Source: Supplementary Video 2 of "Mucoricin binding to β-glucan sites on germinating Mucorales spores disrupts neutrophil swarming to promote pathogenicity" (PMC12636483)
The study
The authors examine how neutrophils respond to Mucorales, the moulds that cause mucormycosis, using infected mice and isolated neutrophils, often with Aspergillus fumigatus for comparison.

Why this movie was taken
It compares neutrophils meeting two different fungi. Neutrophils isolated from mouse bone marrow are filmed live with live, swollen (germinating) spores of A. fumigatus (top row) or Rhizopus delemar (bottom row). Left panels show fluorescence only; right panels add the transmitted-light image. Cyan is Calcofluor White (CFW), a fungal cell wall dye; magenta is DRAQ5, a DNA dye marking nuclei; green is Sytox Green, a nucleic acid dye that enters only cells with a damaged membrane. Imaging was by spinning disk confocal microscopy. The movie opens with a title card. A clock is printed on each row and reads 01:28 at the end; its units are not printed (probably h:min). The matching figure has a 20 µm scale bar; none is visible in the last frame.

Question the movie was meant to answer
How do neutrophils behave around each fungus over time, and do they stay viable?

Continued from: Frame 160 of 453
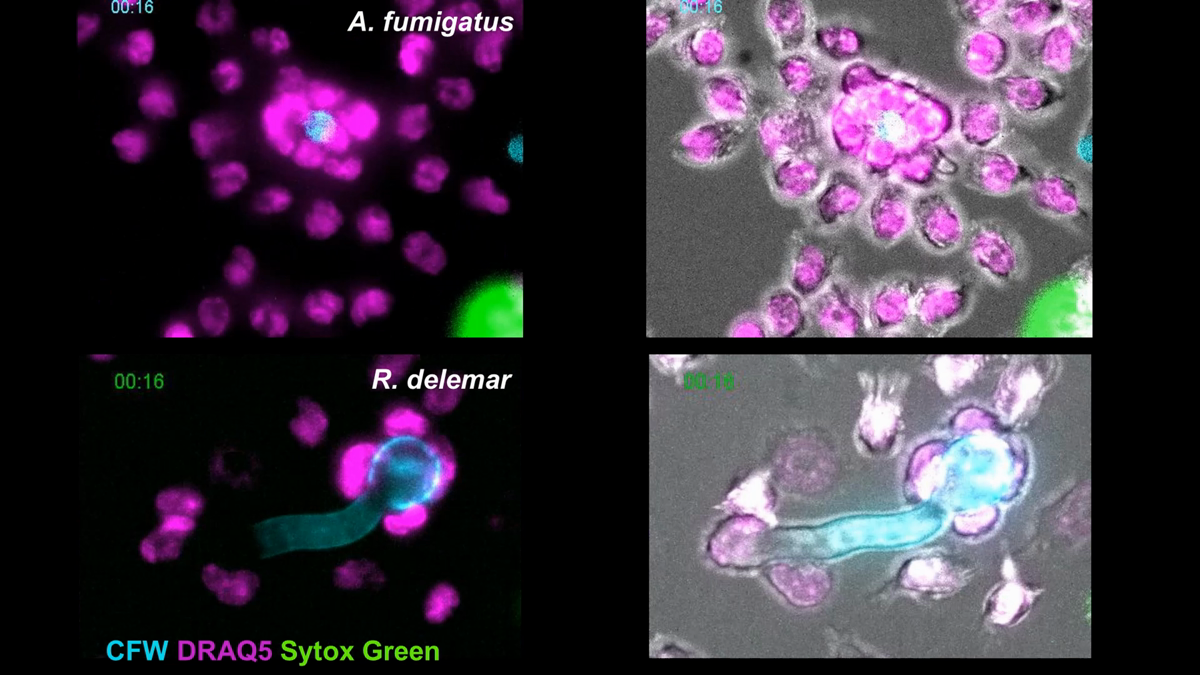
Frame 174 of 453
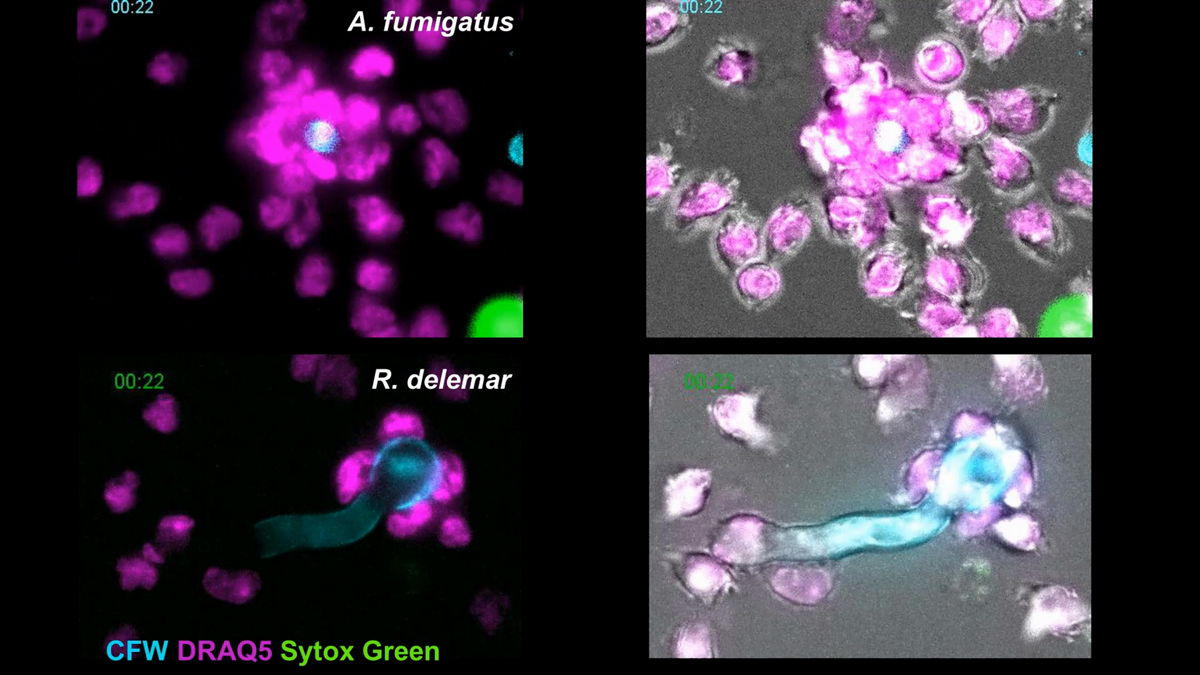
Neutrophils keep adding to the *A. fumigatus* cluster, which has outgrown its single ring. By 00:20 new cells join its margin and the last visible piece of germ tube disappears beneath them; by 00:22 the smooth boundary has become a ragged, lobed mass with blurred nuclei, as expected if cells now stack in layers. Most outer cells are probably too far from the wall to touch it, so signals from neighbours, such as leukotriene B4, may be sustaining recruitment, making this look more swarm-like than simple adhesion.

On *R. delemar*, the collar stays about one cell thick, with perhaps one neutrophil joining, while the same two positions at the tube tip and flank remain occupied. Free cells move past without piling on. Lower local cell density could contribute to this difference.

The faint ring-like nucleus has gone without a Sytox signal in its place, which favours the out-of-focus reading. Attached cells still exclude Sytox; the faint grains below the *R. delemar* spore look like drifting debris, and the edge patch near *A. fumigatus* has receded, probably by drift.

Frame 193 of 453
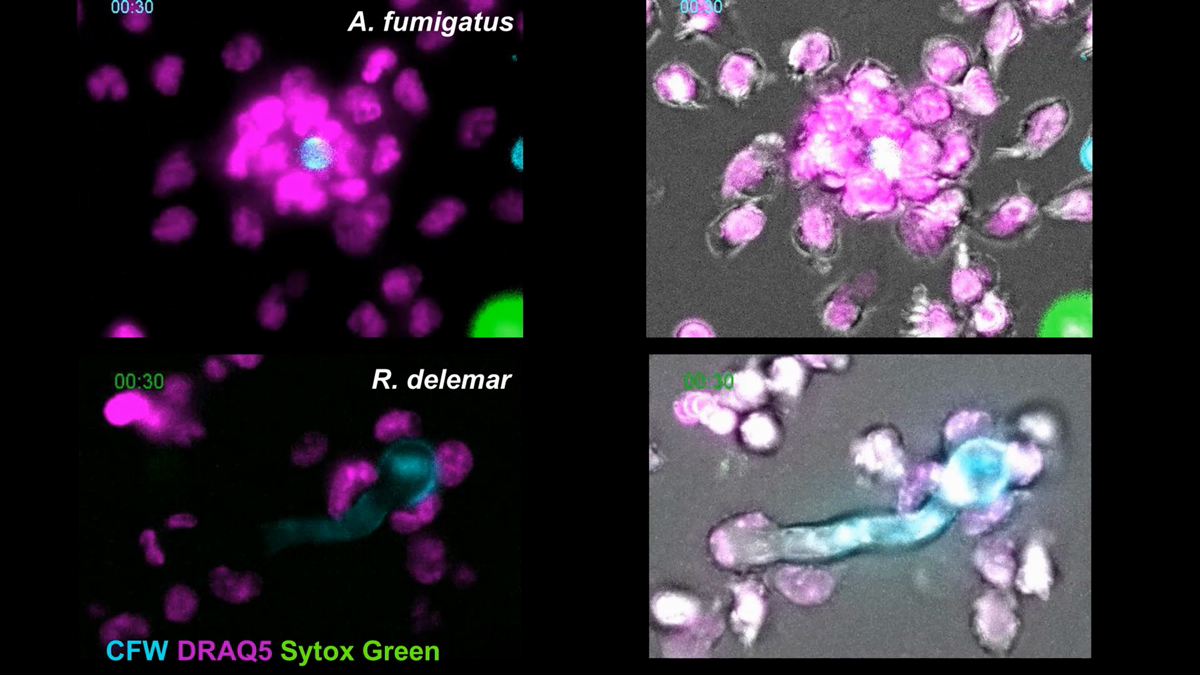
Neutrophils around *A. fumigatus* are still joining the cluster, but more slowly. Its nuclear footprint grew by roughly half or more between 00:16 and 00:22, but by only about 12 to 23% between 00:22 and 00:30, as its ragged margin rounded up into a compact mass and edge cells shifted. Nearby cells remain polarised with ruffled ends, but many lie apart from the mass, so net recruitment is probably falling, perhaps because signals have weakened or local supply has dropped. The enclosed germ tubes have not re-emerged.

On *R. delemar*, the collar still has only about four or five cells. One nucleus stretches along the neck where tube meets spore, as if its cell is spreading over the wall, and the tip and flank cells stay put. By 00:28 to 00:30 a pale, rounded body with no clear DRAQ5 signal stands out from the collar; it may be a cell above the focal plane or the start of swelling. The tube shows no clear lengthening. Away from the fungus, a rounded clump with very DRAQ5-bright nuclei has entered from the field's edge; these could be stacked or condensing, early apoptotic cells, but they exclude Sytox Green.

No neutrophil on either fungus has newly admitted Sytox.

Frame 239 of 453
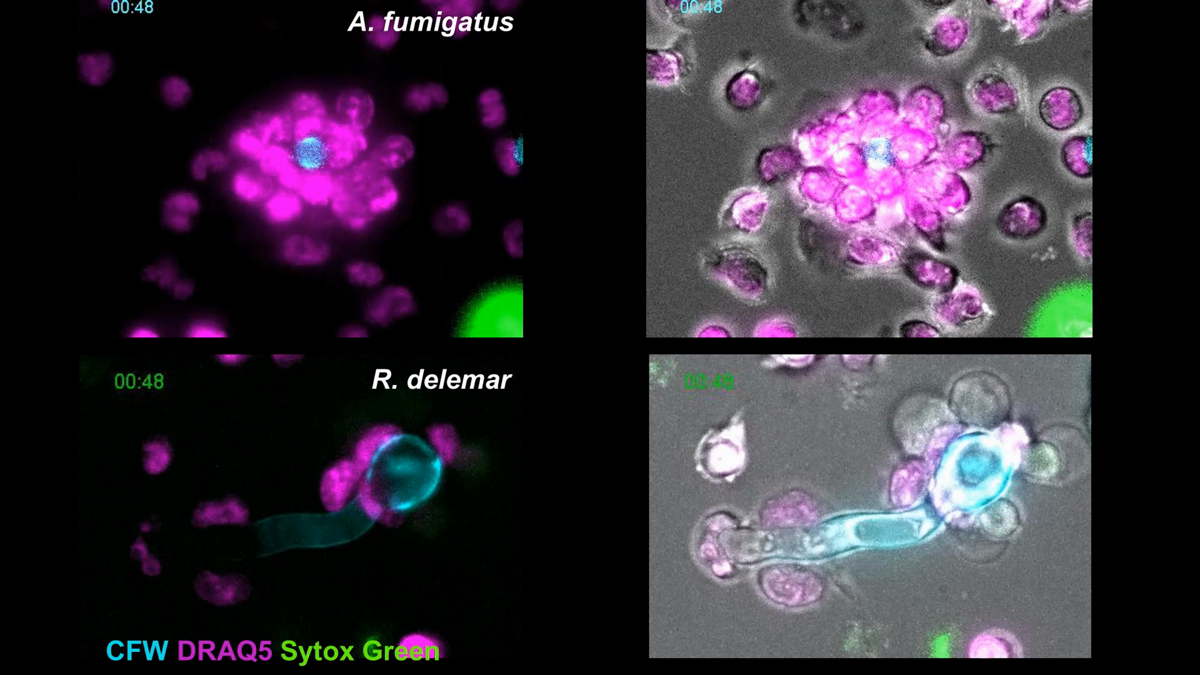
Neutrophils on the *R. delemar* spore body are now showing signs of injury. One is already a pale balloon at 00:34, and by 00:48 four bulge outward around the collar, some as wide as whole cells. Several have a rounded inner body inside a wider, clear shell, so they are probably whole swollen cells whose membrane has lifted away from a rounded nucleus, rather than blebs of the compact collar cells still pressed to the wall. The inner bodies lose DRAQ5 signal as they pale, and a weak Sytox haze follows: clear in the outermost balloon by 00:44 and above background in all four by 00:48. Loss of volume control therefore shows before, or together with, the leak, possibly an early step toward lysis. The collar nuclei still exclude the dye. The brighter Sytox patch at the field's edge lies away from the fungus and cannot be tied to contact. The neutrophils at the tube end, joined by one on the opposite flank, have not ballooned, so injury is so far local to the spore body. The tube has not clearly lengthened.

Around *A. fumigatus*, the cluster enlarges slightly until about 00:40, then eases back as its cells become individually distinguishable. Despite dense contact, they neither balloon nor admit Sytox, so crowding alone does not explain the damage.

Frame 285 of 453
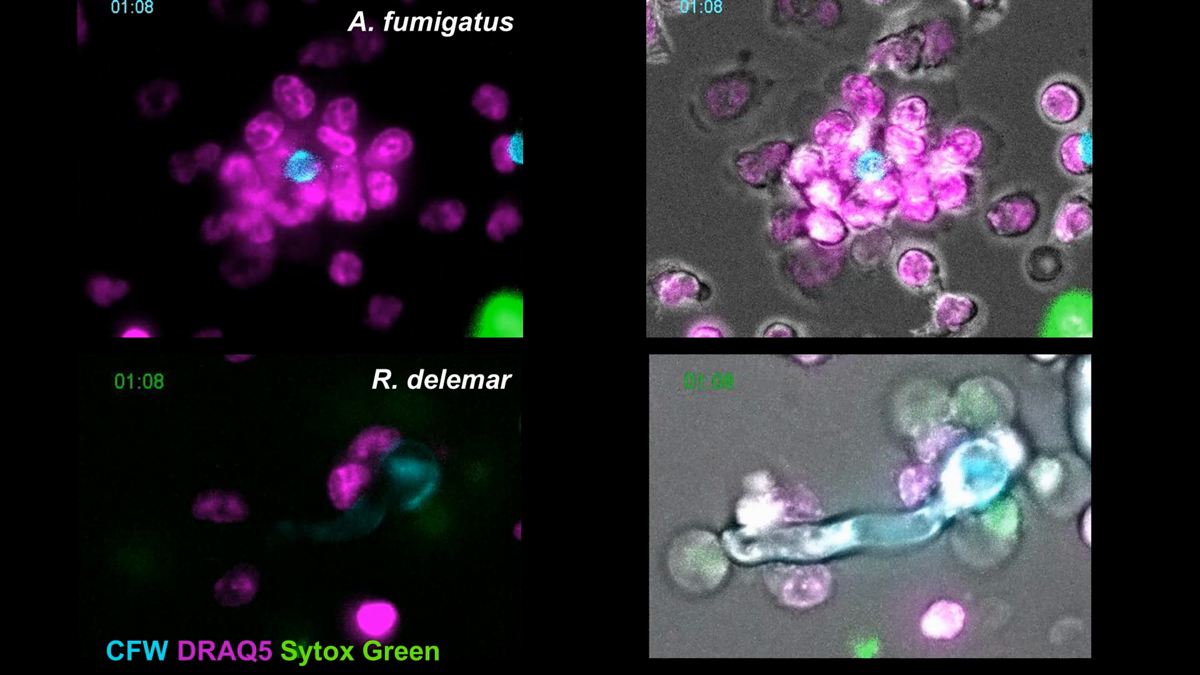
Neutrophils on *R. delemar* are now losing membrane integrity, and injury has spread along the germling. The Sytox haze around the spore body strengthens about twofold between 00:48 and 00:58 and sits mainly in the inner bodies of the balloons, so nucleic acid has probably become accessible inside swollen, leaky cells. This fits lytic death. In other work nuclei also round up and swell before NET release (PMC6138659), but no spread chromatin shows a NET here. The weaker haze and fewer visible collar nuclei from 01:02 to 01:08 come with blurred focus, so they are not evidence of recovery or loss.

The tip neutrophil shows the sequence most clearly. Its lobed nucleus caps the tip at 00:48, is rounded inside a pale shell by 00:52, and loses DRAQ5 by 00:56 as Sytox haze rises, so swelling precedes leakage by a few clock units. It also pulls away from the tip. A free neutrophil meanwhile crawls onto the tube beside it by 00:58, so recruitment continues as attached cells fail. The tube end, now exposed, shows no lengthening.

The *A. fumigatus* cluster loosens into separate lobes but holds the spore. One or two pale, rounded cells with weak DRAQ5 appear at its margin from about 01:02, perhaps swelling or out of focus; none visibly admits Sytox, so prolonged contact is not generally lethal here.

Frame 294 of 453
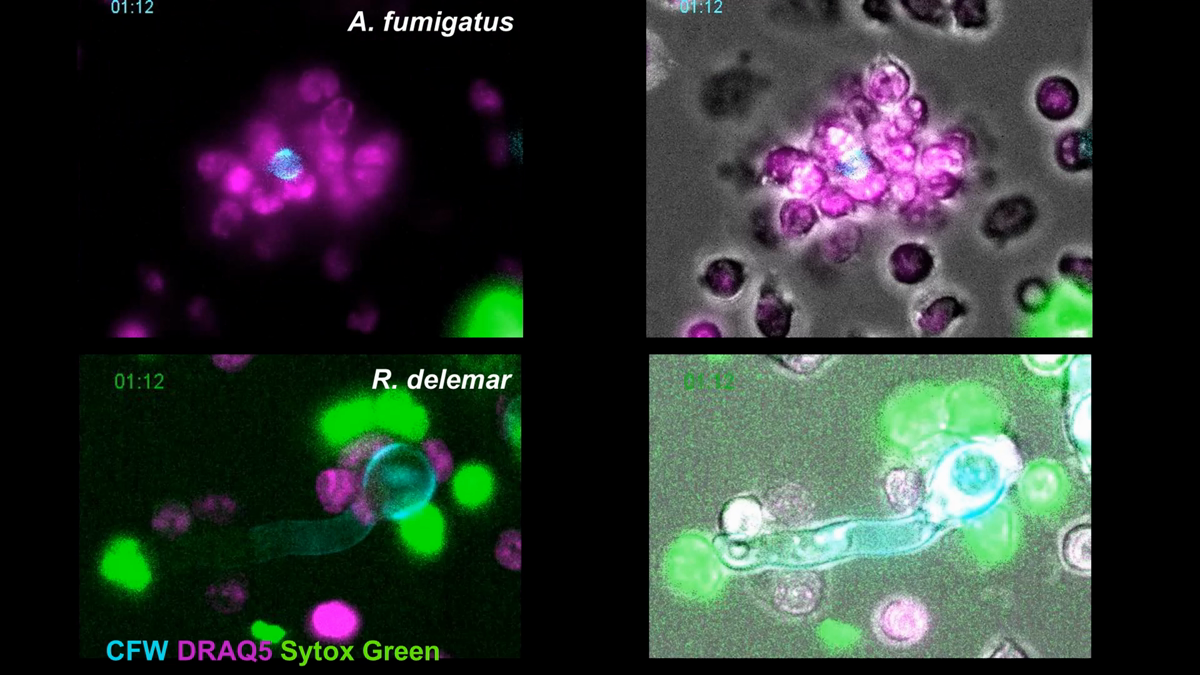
The ballooned neutrophils on *R. delemar* have lost membrane integrity: by 01:12 strong Sytox Green fills those around the spore body and the one at the tube tip. Because all brighten in a single step while that row's background also rises, a display, gain or dye change probably exaggerates the jump. It better reveals leakage already hinted at by the earlier haze than it times a synchronous death. Sytox spans each balloon but stays within rounded limits, favouring lytic swelling with dispersed nucleic acid over a spreading NET, although saturation could hide fine strands.

Compact collar nuclei retain DRAQ5 and still exclude Sytox, as do the cells flanking the tube, so dead and intact neutrophils share the fungus. Some collar nuclei reappeared with better focus at 01:10, so their earlier apparent loss was at least partly optical.

Around *A. fumigatus*, the cluster holds the spore without visible Sytox entry. Its nuclei blur with a focus shift, and its background does not rise similarly, so Sytox brightness cannot be compared directly between rows here.

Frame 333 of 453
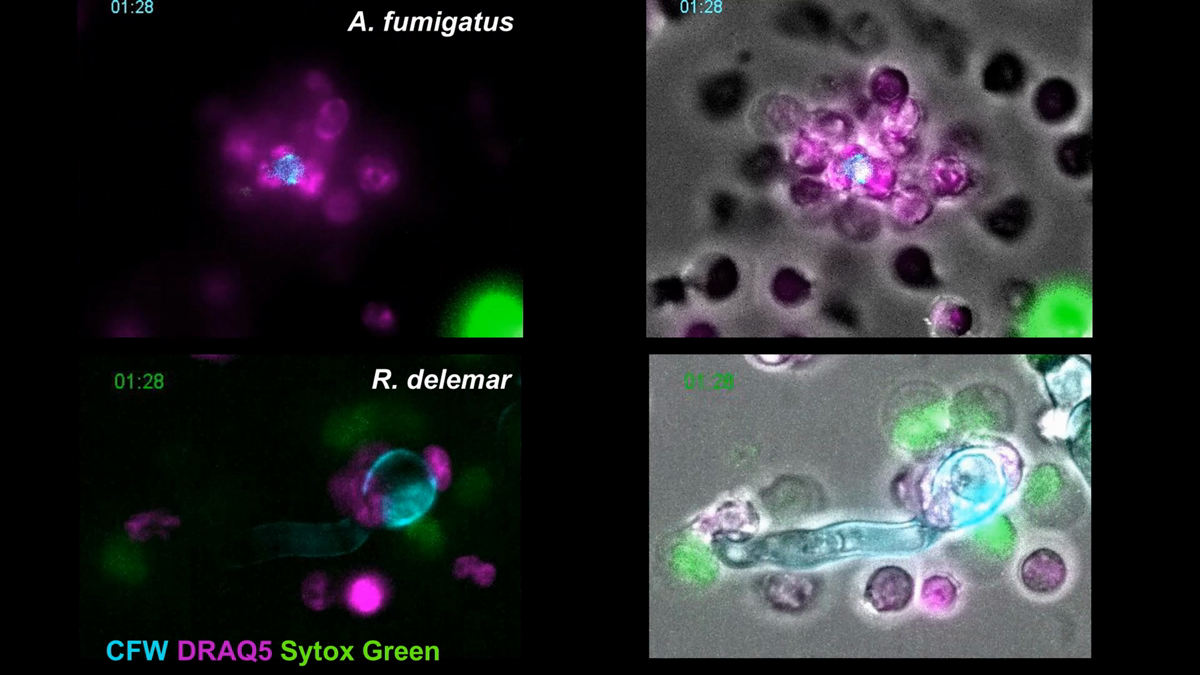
A neutrophil in the *A. fumigatus* cluster now also proves leaky. At 01:18 Sytox Green fills a rounded cell at the cluster's margin and a tapering strand running out from the spore, then both almost vanish at 01:20. The edge patch also sharpens at that single time point, so a focus or acquisition change probably revealed stain normally hidden, and the membranes need not have opened just then. A pale, DRAQ5-poor cell at that place keeps a trace of Sytox to 01:28, supporting a lasting leak. The strand starts at the spore and runs to about the side where a germ tube was covered, so it may be a fungal tube with a failed membrane; released chromatin is the alternative. The other cluster nuclei exclude Sytox in the same view. Another margin cell is a pale balloon by 01:24, without visible Sytox.

On *R. delemar*, the ghosts fall back from the one-time surge to a weak haze held inside wider outlines, which argues against NET release. Two of them, one beside the spore body and the one at the tip, brighten about 1.5-fold by 01:28, so leakage continues. Collar nuclei still exclude Sytox. Near the tip, one neutrophil keeps changing shape beside a dead balloon, while its neighbour loses its nuclear signal and gains a trace of Sytox. The tube has not lengthened.

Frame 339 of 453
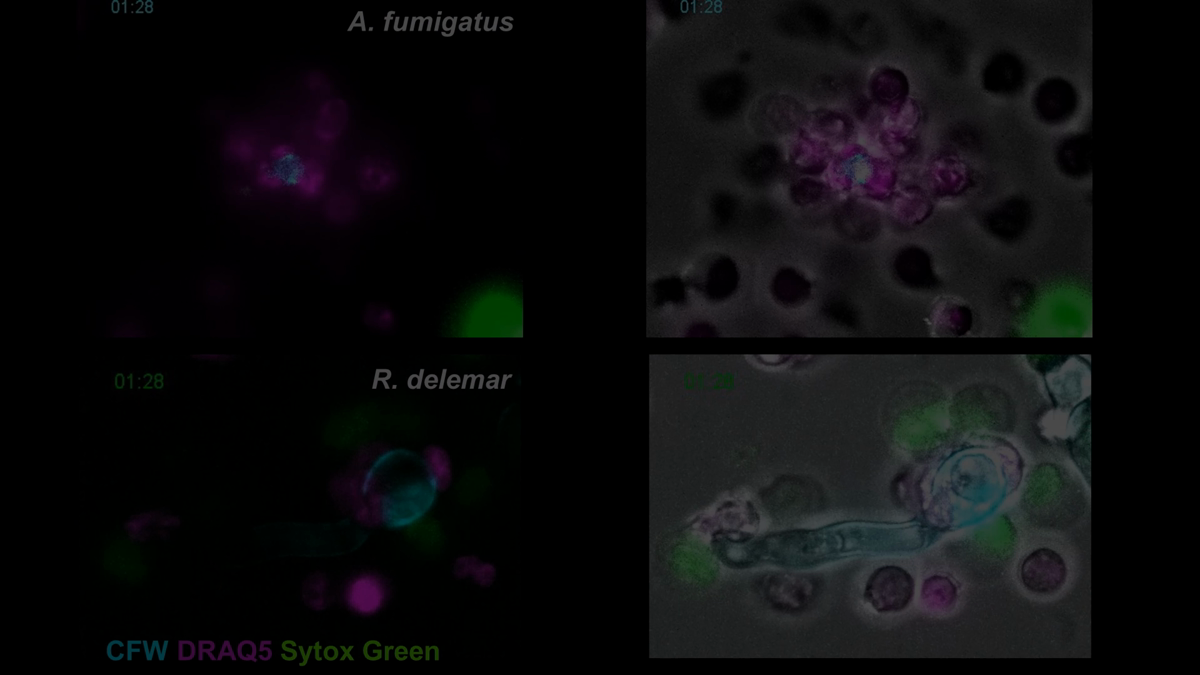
The neutrophils and both fungi show no further change: the clock still reads 01:28 and every cell keeps its place. The dimness belongs to a cut to black followed by a fade-in of this same last view, not to loss of dye or nuclear DNA.

This is therefore the end state. About five Sytox-positive ghosts remain on or near the *R. delemar* spore body and tube tip, beside neutrophils that still exclude the dye. The *A. fumigatus* cluster holds its spore with most members intact, but at least one margin cell is leaky.

The *R. delemar* tube never clearly lengthened. In other work *R. delemar* hyphae go on to average about 135 µm within a day of germination (PMC6158513), so the neutrophils may have restrained this one even as some died. Light damage or a poorly growing spore could also explain this, and without a fungus-only control or viability dye neither killing nor restraint is shown. With one fully visible germling and one cluster, the survival difference is suggestive, not general.

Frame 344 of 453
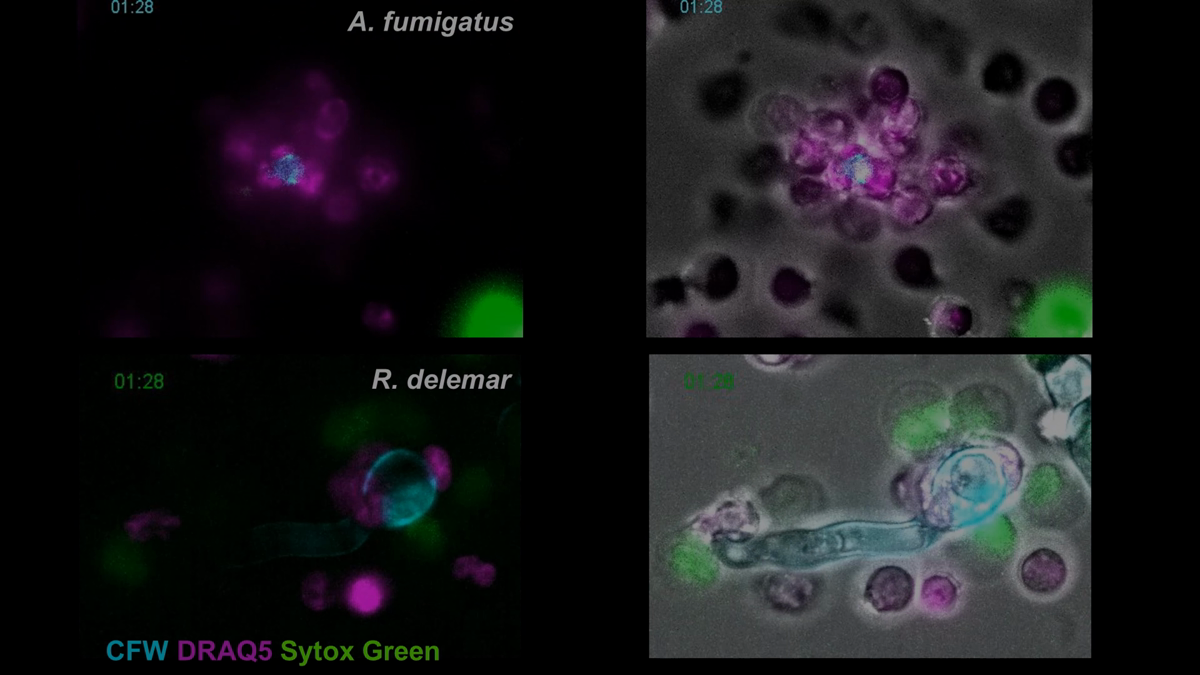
The neutrophils and both fungi have not changed: the clock still reads 01:28, every cell keeps its place, and all three dyes brighten together with the transmitted light, so no cell is taking up Sytox or regaining nuclear signal.

The returning view does suggest that Sytox alone may undercount injured neutrophils on *R. delemar*. Beside the tube near its tip, one swollen, pale cell has almost no DRAQ5 and only a trace of Sytox, whereas the ghosts around the spore body clearly stain. Its nucleic acid may have leaked away or been degraded, it may only have begun to leak, or its nucleus may lie out of focus. The small, rounded, DRAQ5-bright neutrophil on the other side of the tube excludes Sytox; its compact nucleus could reflect early apoptosis, but that remains a guess.

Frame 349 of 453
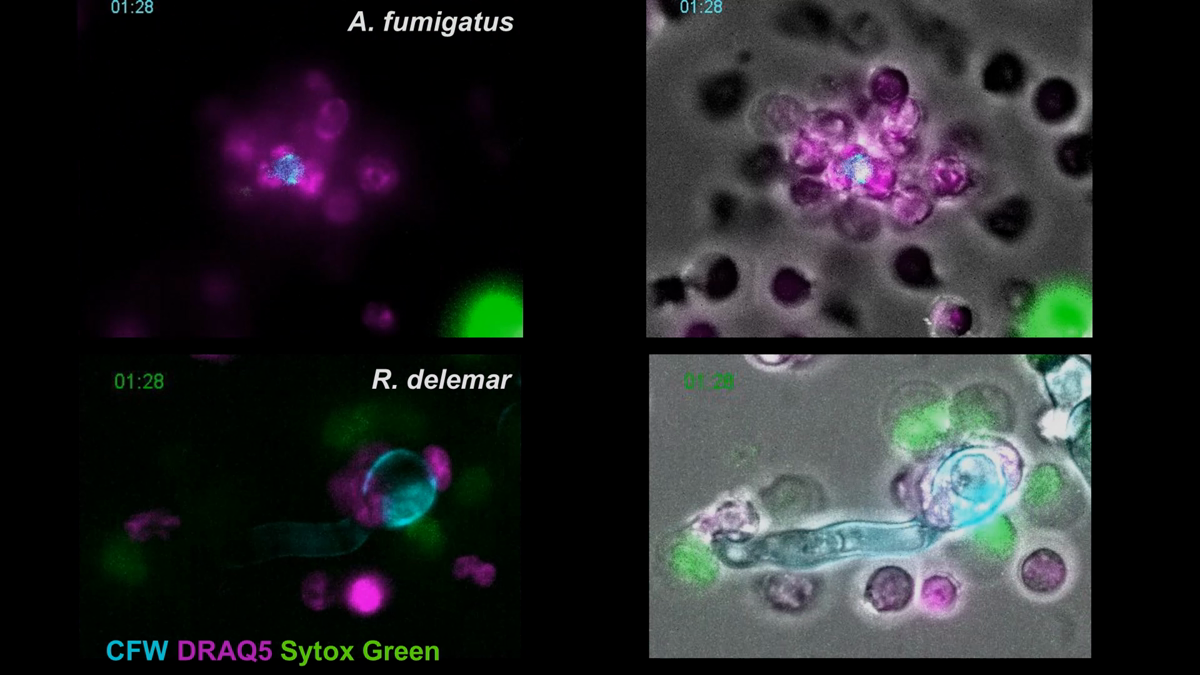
The neutrophils and both fungi are unchanged: the clock still reads 01:28, no cell moves, and the three dyes and transmitted light brighten together, so no further Sytox Green entry or wall growth has occurred.

The restored view refines the *R. delemar* end state. The germ tube still has a sharp outline and uneven internal contents, probably vacuoles and cytoplasm, so the neutrophils have not visibly broken it open, though an intact wall does not prove the fungus is alive. More wall-like material with Calcofluor White signal lies at the field's edge beyond the spore body, probably neighbouring fungus. That fungus could also draw neutrophils away or release products that injure them, so the damage around this spore need not come from its surface alone.

Around *A. fumigatus*, two pale cells at the cluster margin differ: one carries a faint trace of Sytox, whereas a larger, ballooned one shows none. Swelling without visible dye could mean a membrane still intact, or nucleic acid lost or out of focus.

